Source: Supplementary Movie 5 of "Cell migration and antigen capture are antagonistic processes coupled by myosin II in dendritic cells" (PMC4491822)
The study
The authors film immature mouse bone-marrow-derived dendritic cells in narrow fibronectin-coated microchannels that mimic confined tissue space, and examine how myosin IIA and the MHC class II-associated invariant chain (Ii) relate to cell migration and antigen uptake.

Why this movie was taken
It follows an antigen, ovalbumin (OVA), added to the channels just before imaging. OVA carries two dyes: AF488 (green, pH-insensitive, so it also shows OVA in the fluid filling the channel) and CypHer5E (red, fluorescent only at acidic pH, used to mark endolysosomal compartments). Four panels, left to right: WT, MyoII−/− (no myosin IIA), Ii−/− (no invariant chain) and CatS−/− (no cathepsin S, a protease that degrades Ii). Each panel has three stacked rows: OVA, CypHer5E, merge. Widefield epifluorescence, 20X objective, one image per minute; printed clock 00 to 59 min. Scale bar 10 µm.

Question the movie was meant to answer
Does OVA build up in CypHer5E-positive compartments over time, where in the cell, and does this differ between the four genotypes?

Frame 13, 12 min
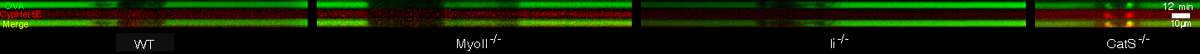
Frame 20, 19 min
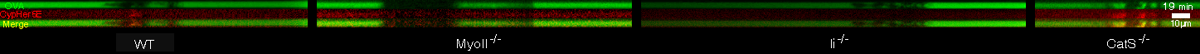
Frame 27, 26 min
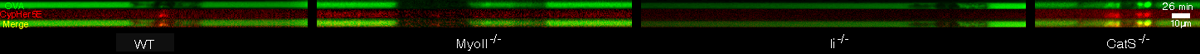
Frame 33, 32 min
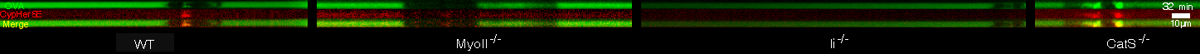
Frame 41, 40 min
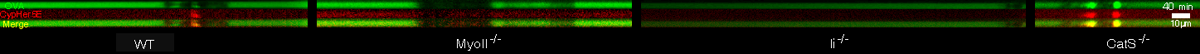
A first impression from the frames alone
The acidic clusters reverse at fairly regular intervals, roughly every 8–12 min, as if polarity oscillates. Seen: the pair shifts forward around 18–19, 26–28, 36–37, 44–45 and 57 min, with backward excursions in between (around 32, 40–42 and 48–51 min), and makes little net progress. Excursions are about 5–14 µm. The intervals look more regular than expected from random jitter. Inference: a delayed-feedback oscillator could produce this, such as competing protrusions at the two cell ends, alternating actomyosin contractility, or a centrosome-centred microtubule tug-of-war. The notes describe reversals but not a characteristic period. One cell with about five cycles is weak evidence for periodicity.

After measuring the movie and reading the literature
One antigen-loaded immune cell shuttles back and forth
One dendritic cell lacking the protease cathepsin S moved back and forth in its channel for an hour and ended almost where it began; turns came about 7-14 minutes apart, but one cell with about five cycles cannot separate a true oscillator from ordinary repeated reversals.

The main test cannot be run here: periodicity needs many cells over hours, and its cause needs actin, myosin or centrosome markers. This movie offers one cathepsin S-deficient cell, about five cycles and no such marker. The other such cell, in Movie 1, does not back up in 19 min.

What is seen is clear. In a narrow channel a dendritic cell can only go forward or back, and this one does both. Its two antigen-filled acidic clusters, the dark gap between them and both cell ends shift together, so the cell itself moves. It covers about 109 µm and ends 2.6 µm from its start. Forward turns fall at 6, 18, 26, 37, 44 and 57 min, backward turns at 10, 24, 32, 41 and 51 min, close to the first reader's list.

Regularity is weaker. Power sits between 8 and 10 min more than free persistent walks usually give (p about 0.001-0.01). Against that, interval spread is ordinary (p 0.14-0.22), the front cluster alone is weak (p 0.061), the 9-min autocorrelation peak appears only in the second half, its whole-movie p is 0.14, and zigzags with fairly regular runs come close (p 0.04-0.14). The feature was also chosen by eye. A simulated clean clock is always detected and a sloppy one rarely, so a loose rhythm is not excluded.

The paper's hints are mixed. Front myosin enrichments are more frequent in these cells but average about three an hour (Fig 3f), too few to pace each turn. In wild-type cells the myosin-speed cross-correlation has side peaks near 3.5 min (Fig 1d), while the authors' search model assumes memoryless phases. Fig 7b appears to print this cell's first 34 min without discussing its zigzag; Supplementary Fig 6 shows uptake, not motion.

Nor is reversing shown to belong to the genotype. The wild-type cell here steps back 4.5 µm once, and the one in Movie 1 backs up about 9 µm. None of the three other cells in this movie reverses repeatedly.

Turning back is known: confined immature dendritic cells under stiff gels lose persistence in 3-4 min (PMC8699733), and melanoma cells can oscillate between two ends (PMC5436877). The likely reading is a slow, weakly polarised cell swapping front and rear on a noisy timescale near 9 min. What is left as new is one cell's record of intervals.

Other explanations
(1) True delayed-feedback oscillator, about 9 min (out-of-phase protrusions, Rho/Rac or myosin cycles): about 20%. For: trough, peak and narrow spectrum; in WT DCs the paper's front-myosin/speed cross-correlation has side peaks near +/-3.5 min (Fig 1d). Against: one cell, about five cycles, peak absent in the first half, interval CV ordinary, front cluster alone weak; front enrichments in CatS-/- average about 3 per hour (Fig 3f), i.e. about 20 min apart, so they cannot pace each reversal one-to-one on average.
(2) Passive motion by flow or pressure after OVA loading: about 7%. For: OVA was added just before imaging; the authors drop the first 5 min for flow in a related assay. Against: mean step grows with time, 1.35, 1.80, 2.40 um per 20 min, and the cell deforms. Pressure was not measured.
(3) Stage drift or registration: about 2%. Against: separation and length change. Not strictly testable.
(4) Nucleus and organelles sloshing in a stationary cell: about 1%. Against: both edges follow.
(5) Centrosome/microtubule tug-of-war: a form of (1), not testable here.

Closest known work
Nearest: PMC8699733 (opened in passages): immature DCs under stiff gels have velocity autocorrelation positive for only 3 min, then negative, and more 150-180 degree turns at about 4 min. Same: loss of persistence and turning back on the timescale of the 4 min trough here. Differs: 2D under gel, no CatS-/- cells mentioned in the passages read, not claimed periodic. Left as new: only the interval record of one CatS-/- cell in a channel.
PMC4491822 (source, opened): same cell and movie; slow/fast phases; no reversal timing found.
PMC5436877 (opened in passages): melanoma cells on fibronectin posts, two end lamellipodia oscillating out of phase; different cell and setting.
PMC7380942 (opened in passages): Rac/Rho oscillation at the front; mechanism candidate only.
PMC9090490 (opened in passages): T cell shape oscillation of about 100 s, faster and not reversing.
PMC10014943 (opened in passages): polarity and oscillation models of migration.
PMC6474329 and PMC9982589, opened by keyword: nothing on reversal or oscillation found.

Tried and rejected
Interval CV as evidence of a clock: ordinary under nulls. Alternating end protrusions from displaced OVA: left-end area lags body velocity by about 3 min (r=-0.55), right end shows no significant relation, and bright clusters contaminate both; not used. Left-edge detection failed at the border, redone. Movie 1 analysis crashed twice, redone. My first WT track began at minute 15 and missed a 4.5 um reversal at 13-15 min; redone and corrected. The WT OVA edge track there is unstable and not used. MyoII-/- red track too dim to time. Amplitude growth: rho 0.54, p=0.11, not claimed. Searches on actin waves, hydraulic resistance and deterministic patterns returned no paper giving a DC reversal period.

